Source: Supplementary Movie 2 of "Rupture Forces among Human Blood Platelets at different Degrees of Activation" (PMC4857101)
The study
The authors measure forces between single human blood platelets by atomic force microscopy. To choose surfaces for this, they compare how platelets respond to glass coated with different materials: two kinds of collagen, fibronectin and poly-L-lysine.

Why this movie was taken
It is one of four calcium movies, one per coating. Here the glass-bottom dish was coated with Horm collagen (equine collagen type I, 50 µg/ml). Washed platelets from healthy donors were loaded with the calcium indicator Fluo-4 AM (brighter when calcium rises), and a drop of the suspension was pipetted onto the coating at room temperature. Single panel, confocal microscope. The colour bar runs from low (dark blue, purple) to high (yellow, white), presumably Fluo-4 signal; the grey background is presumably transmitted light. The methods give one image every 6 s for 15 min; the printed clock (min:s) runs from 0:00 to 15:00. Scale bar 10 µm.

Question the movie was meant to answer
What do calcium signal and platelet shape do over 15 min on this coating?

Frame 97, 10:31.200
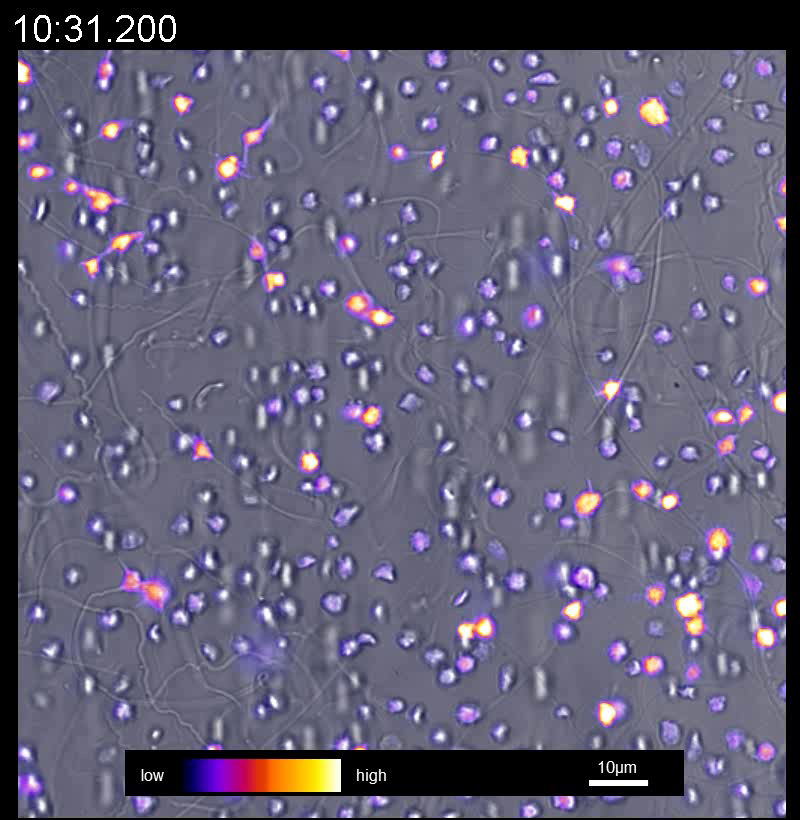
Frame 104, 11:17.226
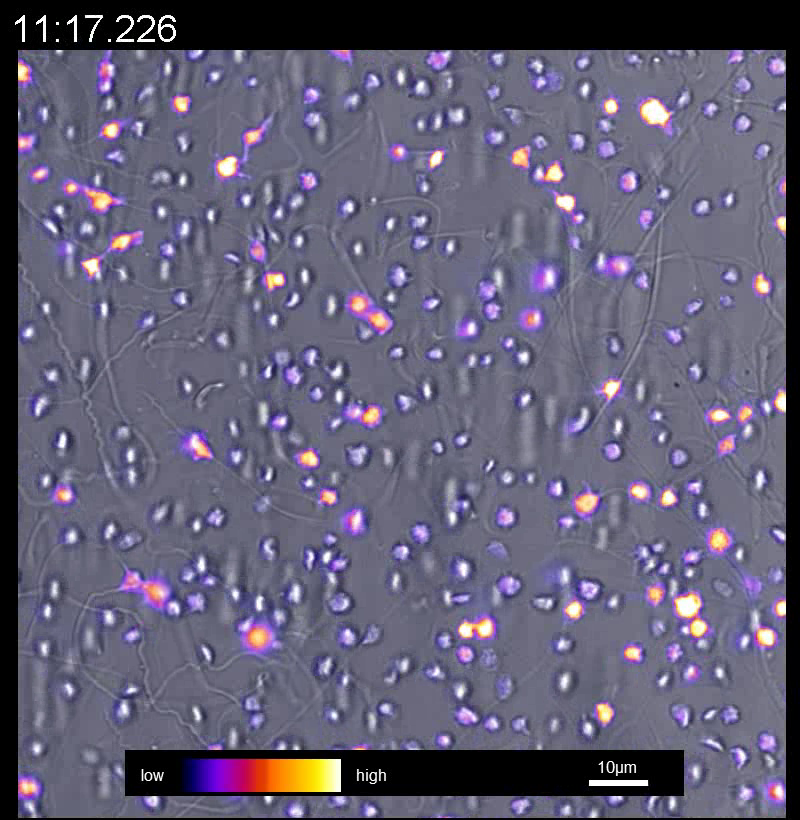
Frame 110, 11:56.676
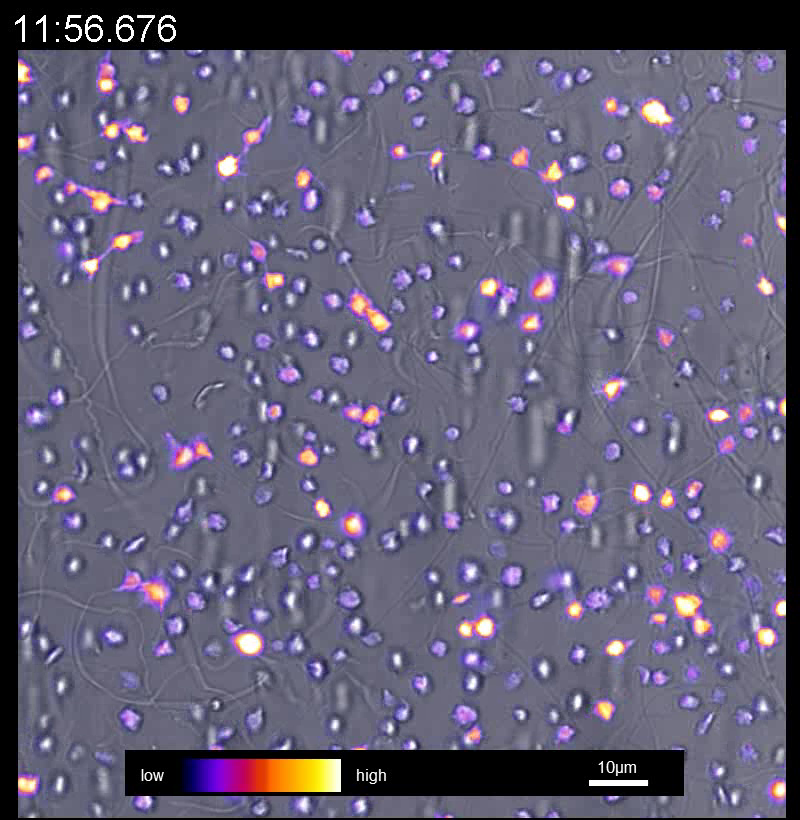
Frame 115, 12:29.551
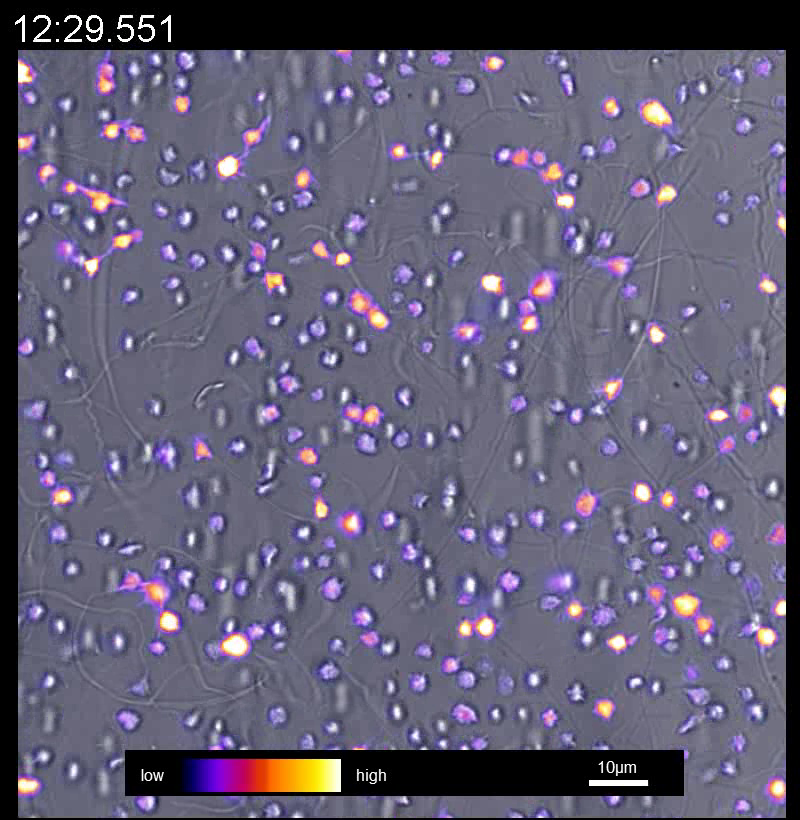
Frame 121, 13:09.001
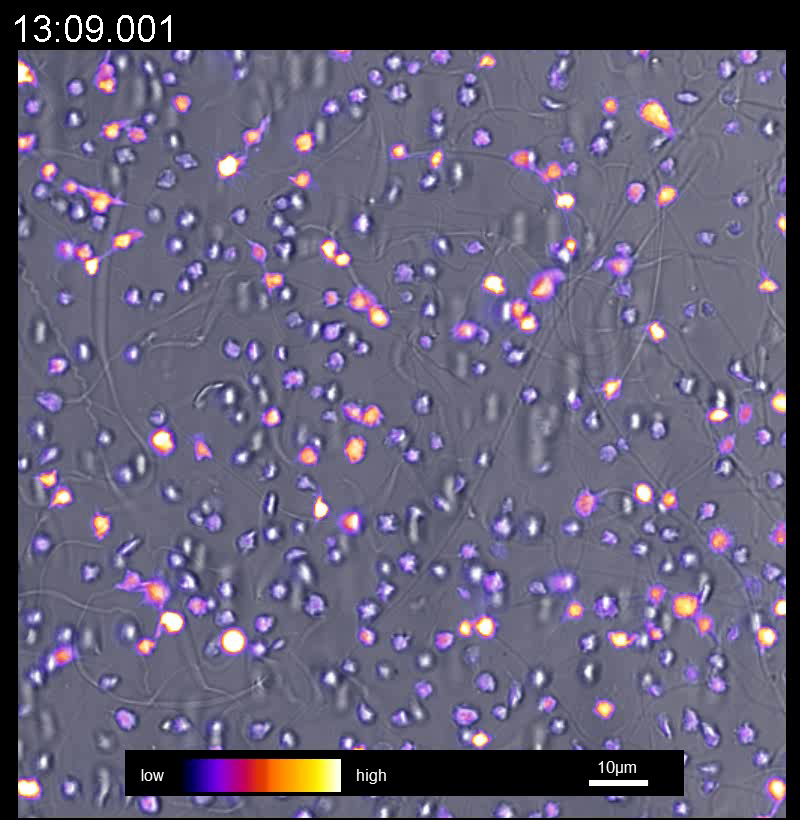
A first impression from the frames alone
A second loose, high-calcium platelet seems to settle out of focus, and a bright cluster then grows around its landing site. Seen: from about 10:31 a diffuse Fluo-4 haze appears at upper right of centre, separate from the lower-left haze in the notes. It condenses by about 11:30. A platelet beside it is saturated by 11:30, and several neighbours are bright and touching by 12:49 to 13:41. Platelets near the lower-left round cell also fire at 12:03 to 12:42. Known: activated platelets release ADP and thromboxane. Inference: some platelets may reach high calcium before firm collagen contact, then act as mobile seeds that recruit their landing neighbourhood. Both hazes first show at a focus reset, so their time of onset is uncertain, and dense landing or shared collagen could also produce the cluster.

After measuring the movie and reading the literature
Bright platelets can drift down; seeding is unproven
A few platelets already glow with high calcium while still above the surface, even on coatings without collagen, but in this movie the bright cluster began before its supposed seed came into view, and platelets near one another did not clearly switch on together in time.

The question was whether a platelet already high in calcium came down beside the collagen and started a bright cluster around itself. The decisive tests, z-stacks and blockers of ADP or thromboxane, cannot be run on this movie, so cause stays open.

The haze is real. It appears at upper right of centre in frame 97, strengthens more than threefold by 106 and condenses in place. The patch around it becomes brighter than any of 173 random sites, though it was chosen for that. But the cluster did not start with this haze. Two of its cells were brightening at frames 85-88, about a minute earlier, and a haze had been at almost the same place in frames 86-87. I infer, without proof of identity, a cell hanging on a raised fibre. The later members have separate histories: a parked platelet fired at 106, a small cell brightened while touching an older bright one, and another hanging platelet came into focus at 125.

The focus reset at frame 97 is at least partly a video keyframe: sharpness rises every twelve frames, in the same phase in all four movies. Onset times are uncertain accordingly, although the lower-left haze was already rising at 95-96.

One half of the interpretation has support. The lower-left cell is bright while moving and out of focus, and one cell on fibronectin, where there is no collagen, descends with growing fluorescence and stays round and saturated. PLL shows bright bodies drifting in too. High calcium can thus precede firm collagen contact; whether such cells are activated or simply damaged is untested.

The recruiting half is not supported, and not fully excluded. On Horm collagen, 72 onsets lie no nearer to bright cells than settled dim platelets do, and close onsets are not close in time, in a test that usually found a planted 10% of triggering. The lower-left cell has no excess of bright neighbours (8 of 91 neighbour-frames); the two firings noted near it are 14 um away. Against this, a stricter threshold gave p=0.045, and the fibronectin cell's neighbours lean more active than elsewhere (9 of 187 neighbour-frames high, 0.048 vs 0.019), which 14% of random sites match.

The paper reports only the ranking of coatings. Recruitment by hypersensitive platelets has been proposed, and in collagen aggregates in plasma, synchronised ballooning was traced to thrombin rather than ADP or thromboxane. What is left as new is small: calcium-bright platelets seen coming into focus.

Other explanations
1. Mobile seed that recruits its landing neighbourhood through ADP/thromboxane: about 12%. For: the 106 firing 9 um away, the extreme patch, p=0.045 at one threshold, fibronectin neighbours leaning high. Against: 2 cells bright before the haze; timing tests null at the other two thresholds (60 and 85); lower-left cell without excess.

2. The upper-right cell was tethered out of plane on a fibre and its calcium rose in place, so it is no arrival: about 60% for that cell, compatible with the best reading. For: rod near the site beforehand, haze at 86-87, fixed position while condensing. Against: identity across frames 88-96 unproven, and out-of-plane fluorescence is rejected by the confocal.

3. Touch between bound cells builds part of the cluster: about 20%. For: 1 small cell brightening after contact. Against: 1 case; within 25 px, 4 vs 2.7 expected, p=0.28.

4. Codec or focus artefact as the whole haze: under 5%. It persists and condenses for over 10 frames; only onset time is affected.

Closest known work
PMC7272428 (passages read), the nearest: hypersensitive platelets are proposed to degranulate and activate insensitive neighbours, from droplets and flow cytometry. Same idea as the seed reading; no surface, no calcium imaging, no positions. PMC5459805 (passages read): Fluo-4 platelets on collagen; ballooning synchronised within aggregates through thrombin, unaffected by apyrase, P2Y12 or P2Y1 block or aspirin. Same dye and surface; recalcified plasma and dense aggregates, so it does not settle washed single platelets. PMC3752459 (passages read): model with an ADP/TXA2 boundary layer up to 10 um from a thrombus under flow; it guided the distance tested. PMC8910683 and PMC6012506 (abstracts in listings only): procoagulant platelets with high calcium lose aggregating properties; collagen causes ballooning. What is left as new: only the sight of calcium-bright platelets coming into focus on collagen and on fibronectin, without a mechanism.

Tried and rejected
My earlier idea that loose bright cells leave neighbours unusually quiet was dropped: on fibronectin neighbours lean more active than at random sites. An additive overlay model fitted poorly (median residual 26) and a screen-blend model better (8). The PLL distance excess (40 px: 32 vs 25.3, p=0.01) was not taken as recruitment: few settled dim cells serve as null, and close onsets were not close in time (14 vs 22.3). On collagen G the 40 px distance count was 11 vs 6.8, p=0.059, and Knox was not significant. The rod centroid at the haze site is noisy because other cells enter the window, and the third-haze trace was contaminated by neighbours, so neither is used for numbers. Of the best-scoring arrival candidates, many were platelets already in focus that brightened in place. Searches for direct reports of platelet-to-platelet calcium propagation gave nothing closer.

